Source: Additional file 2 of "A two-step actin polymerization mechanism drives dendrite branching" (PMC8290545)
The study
The authors film the PVD neuron, a sensory neuron with a highly branched dendritic arbor, in living, levamisole-treated C. elegans larvae at the third larval stage (L3), and compare wild type with mutants of proteins that regulate actin.

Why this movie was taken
It is the example for animals carrying a null mutation in unc-34, the only C. elegans Ena/VASP protein (an actin filament elongation factor). PVD expresses myristoylated GFP, a marker of dendrite shape (shown in white on black); it does not report actin. It is a single panel showing a small part of the arbor. Each frame is a maximum projection of a confocal stack (by the methods, 12 planes 0.75 µm apart), one every 90 s, with a printed clock (min:s) from 00:00 to 58:30. Scale bar 5 µm. Yellow asterisks were added by the authors to point at places on the dendrite.

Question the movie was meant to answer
Without UNC-34, how do the dendrite's tips and branches change in shape and length over time?

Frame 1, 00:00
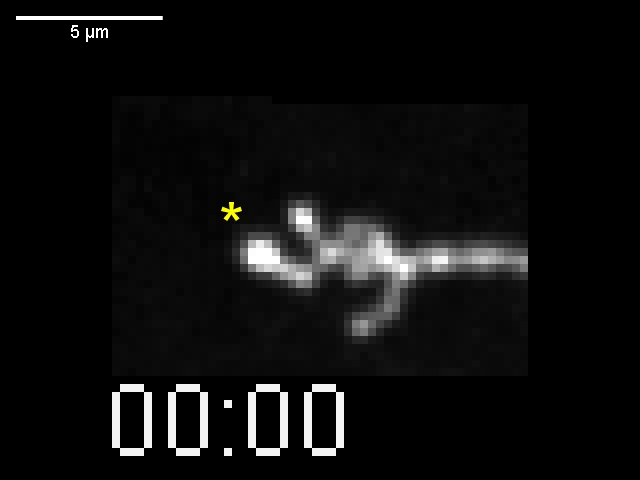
PVD is a mechanosensory and nociceptive neuron whose dendrites spread in an orderly, repeatedly branched arbor beneath the worm's skin. In L3 larvae the arbor is still being built: known work shows that side branches emerge, extend and often retract, while the receptor DMA-1 on the dendrite reads skin-derived cues and, with HPO-30, recruits actin regulators. Branched actin made by Arp2/3 and its activators pushes the membrane outward. Ena/VASP proteins stay on growing barbed ends, speed elongation and hinder capping, favouring long filaments and thin, filopodium-like protrusions. This animal lacks UNC-34, so the movie asks what the tips can still do without that activity. Myristoylated GFP shows only the membrane, so any actin explanation will be inferred.

At the start, the dendrite already carries several protrusions, so branches can form without UNC-34. A thin shaft gives off a curved side branch about 3 µm long, then broadens into a dimmer, irregular patch and splits into two short, blunt processes. The tip nearest the asterisk is swollen and bright, probably because membrane is concentrated there, although a process folded in depth would look similar in projection. One frame cannot show whether these tips are growing, stalled or retracting.

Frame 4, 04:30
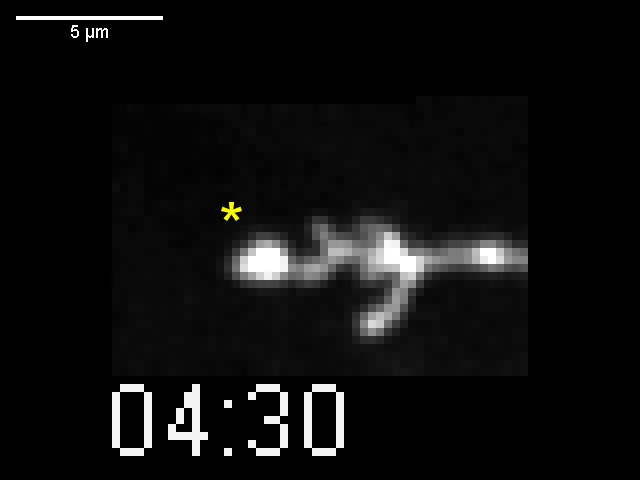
The two end processes now behave differently: one retracts while the other swells and edges forward. The thinner process loses its bright tip, then shortens from about 1.5 to 1 µm and dims to a stub, so this dendrite can still withdraw protrusions without UNC-34. Loss of filament support, with disassembly or myosin pulling, could drive this, but a membrane marker cannot tell them apart.

The process nearest the asterisk lengthens by about 0.5 µm, an advance partly hidden because the whole arbor drifts backward. Its elongated bright end rounds into a larger bulb, mostly in the last 90 s, as its neck dims. Membrane probably shifts from neck to tip, though folding in depth could contribute. A bulb that gains more width than length would fit pushing by branched actin with little sustained filament elongation, but membrane pooled at a slowly moving tip would look similar.

The side branch bends but keeps roughly its length. Bright spots on it and the shaft change position, possibly carried membrane, but 90 s sampling cannot track them.

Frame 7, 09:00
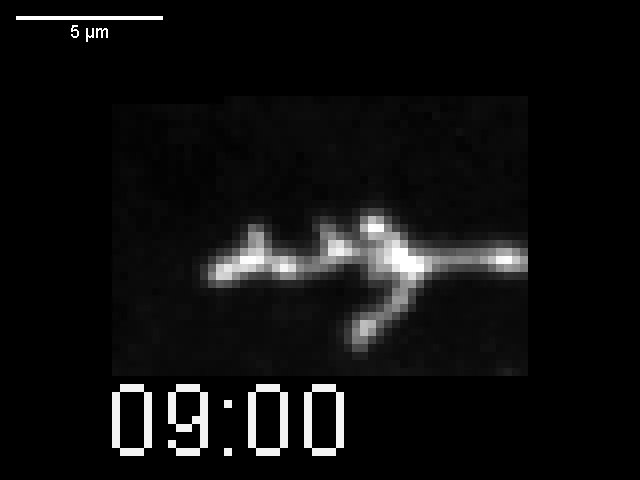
The swollen tip reshapes into a small fork, so the bulb was not a dead end: without UNC-34, this dendrite can still turn a swelling into separate processes. By 06:00 the bulb is triangular, with a faint forward extension and a side peak. By 07:30 these are a leading process with a bright end and a roughly 1 µm side process. The tip advances about 1 µm relative to the branch point, most of it by 07:30, then slows as the side process dims.

The bulb probably held membrane that the new processes drew on, with Arp2/3-branched actin or other elongators such as formins perhaps pushing outward. A folded process flattening into the imaging plane could also contribute.

Farther back, the side branch lengthens by roughly 0.5 µm, and the lobe opposite it sharpens into a bright-tipped stub. The retracted stub neither regrows nor disappears, so each tip behaves independently.

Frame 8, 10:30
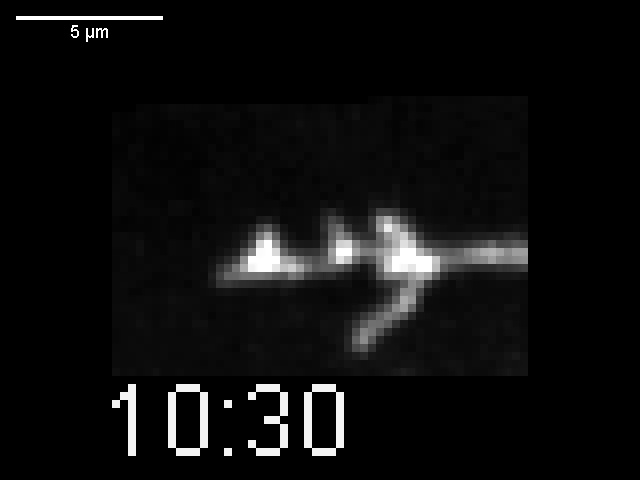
The forked end shifts its bulk from the leading process to the base of the side process, changing shape without growing. The leading process loses its bright end and becomes a thin, faint extension, while the side process broadens at its base into a bright triangle. Allowing for a roughly 0.3 µm shift of the whole arbor, neither process clearly changes length, so the side process's earlier dimming did not lead to its retraction.

Membrane probably flowed back from the leading process and neck into the junction, though folding in depth could also stack signal there. The thinner process likewise lost its bright tip before shortening earlier, so this leading process may be losing support, but it has not retracted. Weak or short-lived actin support without UNC-34 is one possible cause; this marker cannot test it.

Farther back, the main branch point brightens while the side branch tip and the shaft's bright spot dim. The side branch keeps its length, so membrane can redistribute without extension or retraction.

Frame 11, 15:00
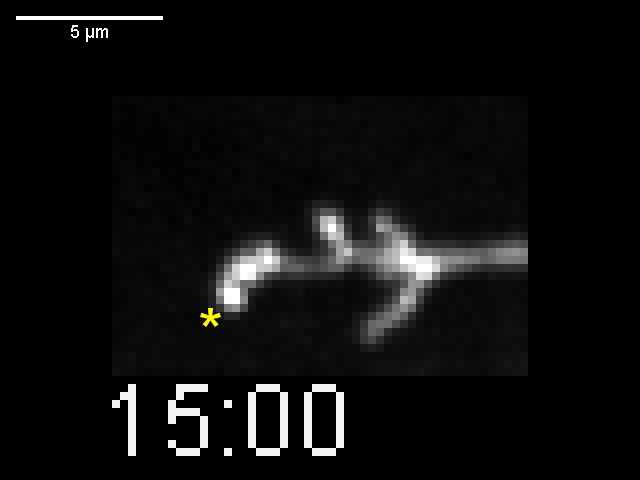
The dendrite reinvests in its leading process while the neighbouring side process withdraws. Until 12:00 the membrane stays piled at the fork and the leading process remains thin. By 13:30 that process has filled into a bright bulb as the side process shrinks, and by 15:00 the bulb has become a curved finger turning toward the asterisk. The finger has gained perhaps 0.5 µm, while the side process has lost about the same and is now only a shoulder.

The leading process was therefore not committed to retraction, as 10:30 suggested. Membrane probably moved from the collapsing process into its neighbour, with actin assembly by UNC-34-independent factors possibly pushing and steering it. Swinging in depth could also contribute to the apparent turn.

The stub that retracted earlier regains a bright tip and extends slightly, so retraction here is reversible. The side branch withdraws instead, by about 0.6 µm, losing the length it had gained by 10:30. Without UNC-34, small steps can still add up: the leading process is now roughly 1.7 µm longer than at 00:00.

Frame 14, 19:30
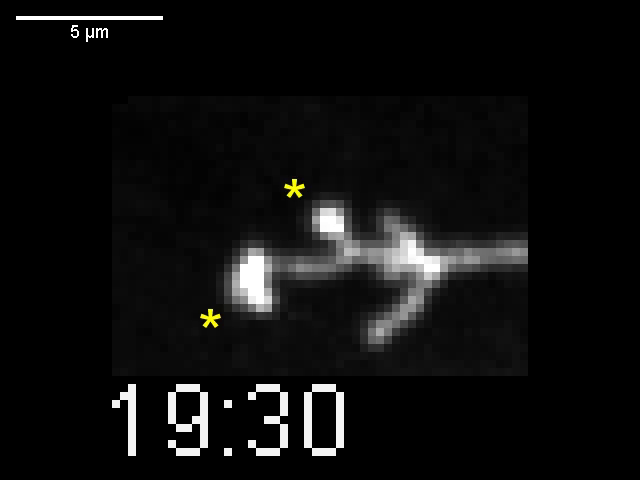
The leading process fails to hold its finger shape and collapses back into a broad bulb, so its gain by 15:00 was transient. The curved finger widens into a wedge by 16:30 and a compact, bright mass by 18:00. By 19:30 the mass is elongated across the shaft, its lower end has swung back from the asterisk, and its leading edge has retreated roughly 0.3 µm after allowing for a small shift of the arbor. Membrane probably gathers here as the finger shortens, although folding in depth could also concentrate the signal. Short-lived, broad protrusion fits branched actin without sustained filament elongation, but the membrane marker cannot show this.

The once-retracted stub swells at its tip by 16:30, dims at 18:00 and swells again by 19:30, while staying about the same length. The authors mark it only in the two swollen states. Swelling is therefore reversible and need not lead to extension. The side branch holds its length until 18:00, then regains about 0.3 µm as its tip brightens.

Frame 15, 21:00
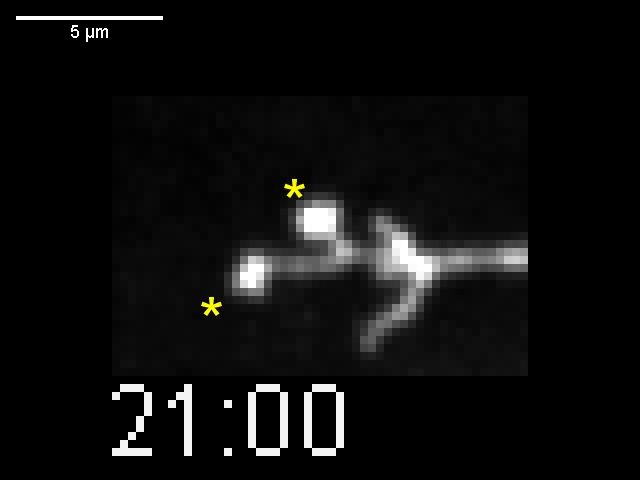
The leading process keeps losing bulk while the once-retracted stub gains it, so the two end tips change in opposite directions. The leading mass loses its lower end, about 0.5 µm, and becomes a smaller, dimmer, rounder bulb. Its front stays in place as the rest of the arbor drifts about 0.3 µm forward, so any further retreat relative to the shaft is no more than that. The stub's head becomes broader and brighter, but its length changes by less than a pixel.

Membrane may be passing from one tip to the other, as suggested for the fork earlier, but the shaft between them does not brighten, so independent local changes or tilting in depth fit equally well. Once more, swelling occurs without clear extension. That is consistent with poor filament elongation without UNC-34, although this marker cannot show it.

The side branch loses its bright tip but not its length, again separating membrane redistribution from retraction.

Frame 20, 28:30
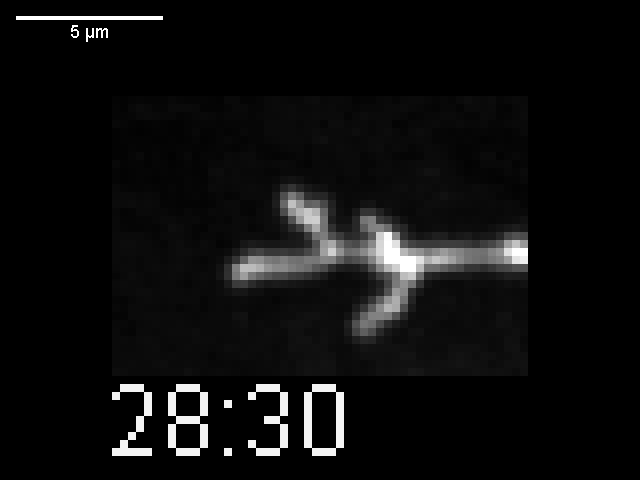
The once-retracted stub turns its swollen head into a thinner finger, so without UNC-34 this dendrite can still convert a bulb into an elongating process. The head stays broad and bright until 24:00, loses bulk by 25:30 and is compact at 27:00. Then, within 90 s, it becomes a narrow process reaching roughly 0.5 µm farther from its base. Stored membrane probably feeds this extension, as at the earlier fork, with formins or Arp2/3-branched actin perhaps pushing. A head folded in depth could simply have straightened. This qualifies the 21:00 note: swelling without immediate extension may precede growth.

The leading process retreats. Its bulb dims, refills at 24:00–25:30, then fades as signal becomes more even along the process, suggesting that membrane spreads back from the tip. Measured against the drifting branch points, it shortens by roughly 0.6 µm, and has now withdrawn by at least 1 µm since 15:00 in a series of small steps. The side branch keeps its length within a pixel or two until 27:00, then withdraws by about 0.4 µm.

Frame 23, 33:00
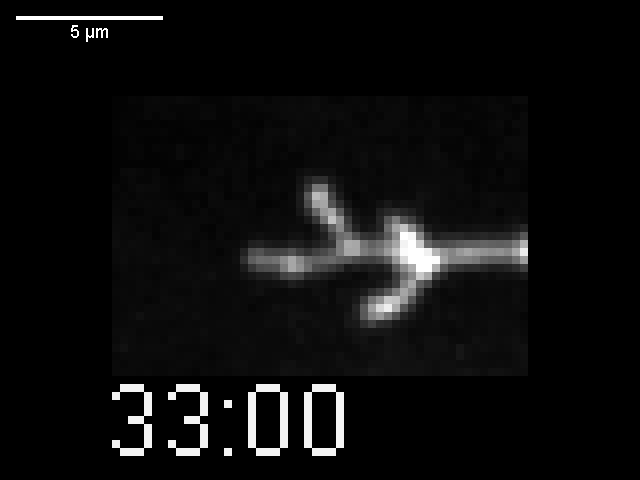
The leading process moves its membrane load back from its tip without losing length, so a bright tip is not needed to keep a protrusion out. The load spreads along the distal half by 30:00 and gathers into a compact swelling about 1 µm behind the end by 31:30. That swelling then dims in place. The tip draws back by about 0.3 µm at first, but by 33:00 it is as far from the main branch point as at 28:30, as a faint, thin extension, so its long retreat has stopped. Membrane probably drains rearward and then redistributes, while enough cytoskeleton remains to hold the process out. A bend in depth could also make the transient swelling.

The once-retracted stub keeps most of its gain, with only pixel-scale changes in length, but straightens its kink in the last 90 s. The side branch goes on withdrawing, losing about 0.5 µm more by 30:00, then recovers most of that loss as it brightens near its tip and swings toward the shaft. Without UNC-34, tips here withdraw and recover by fractions of a micrometre without net growth; the marker cannot show whether missing filament elongation is the cause.

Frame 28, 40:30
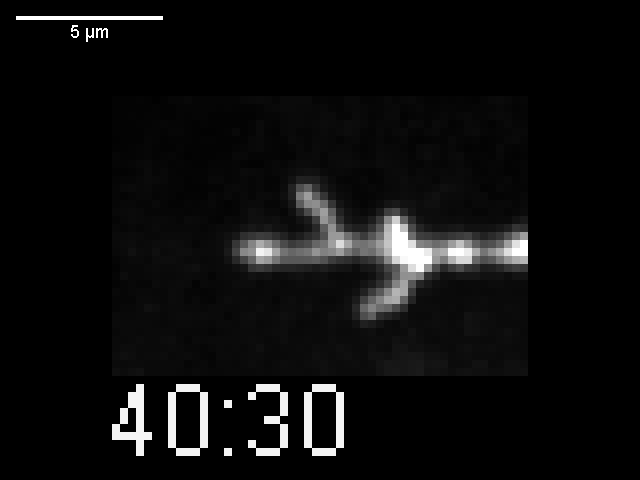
The arbor keeps its layout but reloads its leading tip, again moving membrane without lasting growth. The tip brightens at 34:30, dims by 36:00, then refills into a compact bulb by 39:00. It advances by about a pixel as it fills, but by 40:30 its distance from the main branch point is essentially what it was at 33:00. Its shallow bow also straightens. Together with the rearward drainage seen earlier, this suggests that membrane loading at the tip is repeatedly reversible. Briefly supported pushing that stalls without UNC-34's filament elongation could explain the lack of gain, but so could ordinary fluctuation.

The side branch makes a larger excursion: it extends by about 0.5 µm by 34:30, then draws back by about 0.6 µm between 36:00 and 37:30 into a short branch with a bright swelling near its end. The swelling is gone by 39:00 but the branch stays short. Membrane probably piles up as the branch withdraws, though folding in depth would look similar. The once-retracted stub keeps its extension as a thin process.

New swellings appear along the shaft from 37:30. The one about 1.4 µm behind the main branch point brightens in place and persists, so locally stored membrane or a stalled cargo is likelier than transport in progress, though bending in depth remains possible.

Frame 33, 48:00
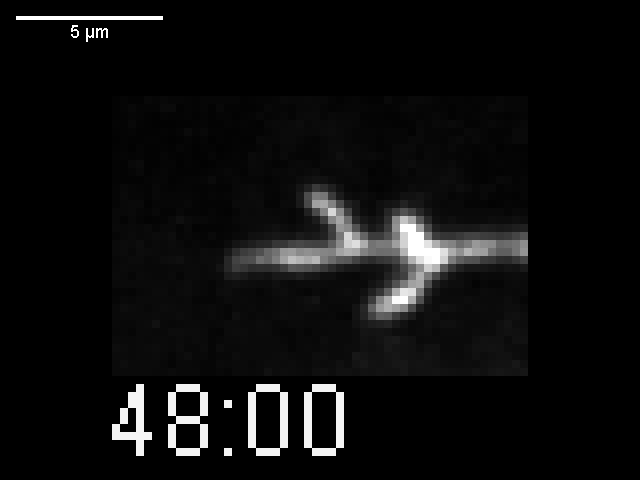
The leading process regrows, so without UNC-34 it can still extend by slow, small steps. Measured from the main branch point, it lengthens by roughly 0.6 µm, which recovers part of the length it lost between 15:00 and 31:30 but leaves it short of its earlier maximum. Most of this comes by 43:30 and is partly hidden by a backward drift of the arbor; later gains are pixel-scale.

Its membrane load does not travel with the front. The bulb spreads by 43:30, regathers by 45:00 behind a faint, thin extension, then elongates and fades toward the fork. Stored membrane may feed the extension, with Arp2/3-branched actin or formins perhaps pushing, while the surplus drains rearward. A process flattening into the imaging plane could also add apparent length. This tempers the view at 40:30 of loading without lasting growth.

The side branch brightens at its bend after 45:00, and the once-retracted stub swings and redistributes signal; neither clearly lengthens.

The shaft swellings disperse by 43:30, so the persistence noted at 40:30 was brief, favouring a transient membrane store over a lastingly stalled cargo.

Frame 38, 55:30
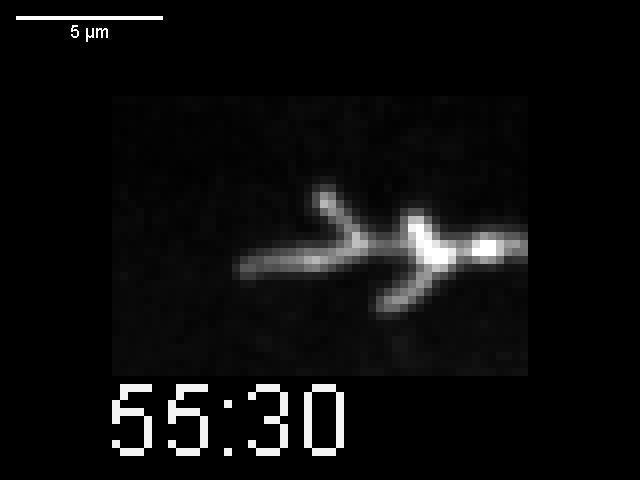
The arbor holds the length it had gained and goes back to moving membrane around within a fixed layout. As the whole arbor drifts back about a pixel, the leading process keeps its distance from both branch points, so the extension noted at 48:00 has lasted without continuing. Its faint end hooks sideways at 54:00 and largely straightens by 55:30, so the tip still flexes without advancing; tilting in depth could contribute.

The once-retracted stub fills into a bulb by 51:00, stays loaded through 54:00 and is thin and dim by 55:30, with no lasting change in length. This swelling did not precede growth, unlike that before 28:30. The side branch also loses its bright bend but not its length.

A swelling reappears on the shaft at 54:00, roughly 1.5 µm behind the main branch point, and enlarges by 55:30. Its return near the 40:30 site suggests a favoured place for membrane to collect, perhaps a nascent branch site, though no protrusion emerges. Stalling fits missing UNC-34-driven elongation, but this marker cannot test it.

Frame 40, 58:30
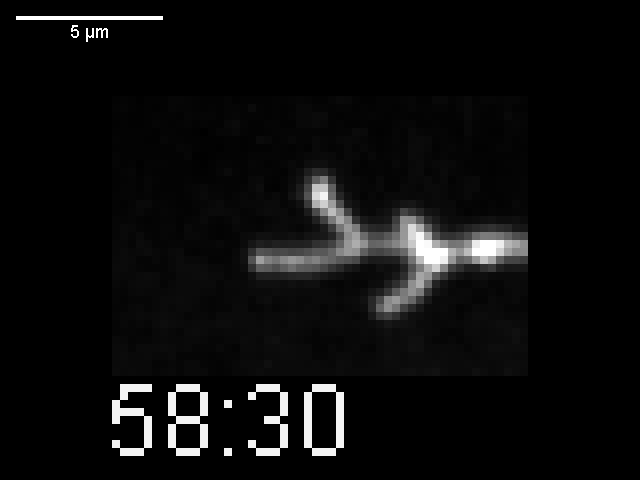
The leading process now retracts, giving back most of the length it gained by 48:00, so the extension that seemed lasting at 55:30 was temporary. Measured from the fork, it shortens by roughly 0.7 µm over both 90 s steps. Its end fills into a bulb at 57:00, then spreads into a thin, more even process by 58:30. Membrane probably piles up at the withdrawing tip and then drains rearward, perhaps because actin support fails or myosin pulls, although tilting in depth could contribute.

The once-retracted stub does the reverse: its tip loads and extends perhaps 0.3–0.4 µm, so control remains local to each tip. The side branch's end brightens and dims without changing length. The shaft swelling persists but sends out no protrusion.

Without UNC-34, this arbor remains active to the end but alternates small gains and losses. That fits weakly sustained filament elongation, but only comparison with wild type can show whether UNC-34 loss causes it.

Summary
PVD builds its arbor by pushing out and withdrawing small membrane protrusions, probably powered by local actin assembly, which this membrane marker does not report. Without UNC-34, the tips stayed active for 58 min. The thinner end process retracted to a stub by 04:30, elongated between 27:00 and 28:30, and finished longer than it began. The leading process turned its bulb into a fork by 07:30 and lengthened by nearly 2 µm in all by 13:30. It formed a curved finger by 15:00, collapsed into a compact mass by 18:00 and then retreated in small steps, losing about 1.5 µm by 31:30 and returning close to its starting length. It regrew by about 1 µm up to 48:00, then lost roughly half of that by 58:30. It ended 0.6–1 µm longer than at 00:00, but about 1 µm short of its longest. The irregular patch near the branch point resolved into a persistent stub by 10:30. The side branch also grew and withdrew: about 3.2 µm long at first, it reached 4 µm at 10:30, fell to 2.7 µm at 30:00, rebounded to 3.6 µm at 34:30 and withdrew again by 37:30, after which it stayed near 3 µm. Tilting in depth could contribute to these changes.

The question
Partly. Without UNC-34, this dendrite's tips repeatedly swell into bulbs, thin into fingers, flatten and occasionally fork. Single steps change length by about 0.3–1 µm in either direction, and successive steps can add up to 1.5–2 µm over 10–20 min, but most of the gain is lost again. Protrusion, elongation and retraction are therefore all possible without UNC-34. The authors' wild-type example shows that neither swelling nor reversal is special to the mutant: its tips also swell, and one branch shortens near the end. However, a tracked wild-type branch passes through swellings and still grows from a stub under 1 µm at 30:00 to roughly 4.5 µm at 58:30, a sustained outgrowth not seen here. That fits weaker net elongation without UNC-34, but it compares one small region in one animal with another, possibly at different branch orders. Earlier work found saltatory extension and retraction in wild-type tertiary dendrites, and found that UNC-34 is needed for self-avoidance, a response that makes neighbouring branches retract, but not for tertiary outgrowth (PMC6605669). Loss of UNC-34 could therefore affect retraction as well as elongation. The movie cannot show actin, and projection hides movement in depth.

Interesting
1. Bulbs are reversible and sometimes precede growth (06:00–07:30, 27:00–28:30), but not always (51:00–55:30). They could be membrane stores or stalled tips that occasionally restart. I am confident that they reverse, but unsure of their role. Faster volumetric imaging of membrane with an actin marker, in wild type and mutant, would test whether actin enters a bulb before it elongates.

2. A shaft swelling appears about 1.4 µm behind the main branch point at 37:30, disperses by 43:30, and returns near that place from 54:00 to 58:30. It could mark a future branch site or a cargo stopping point. My confidence is low to moderate. Longer imaging with DMA-1, vesicle and microtubule markers could distinguish these.

3. The two end tips tend to trade membrane signal: when one brightens between frames the other usually dims (correlation about −0.5 over 39 steps), most strongly in the first half hour and weakly afterwards. Their lengths are barely linked (about −0.1 to −0.2). They may share a limited membrane supply while length is set locally. My confidence is low to moderate, since this is one arbor and its brightest pixels are saturated. Correlating tips across many arbors, then laser-cutting one tip, would test for competition.

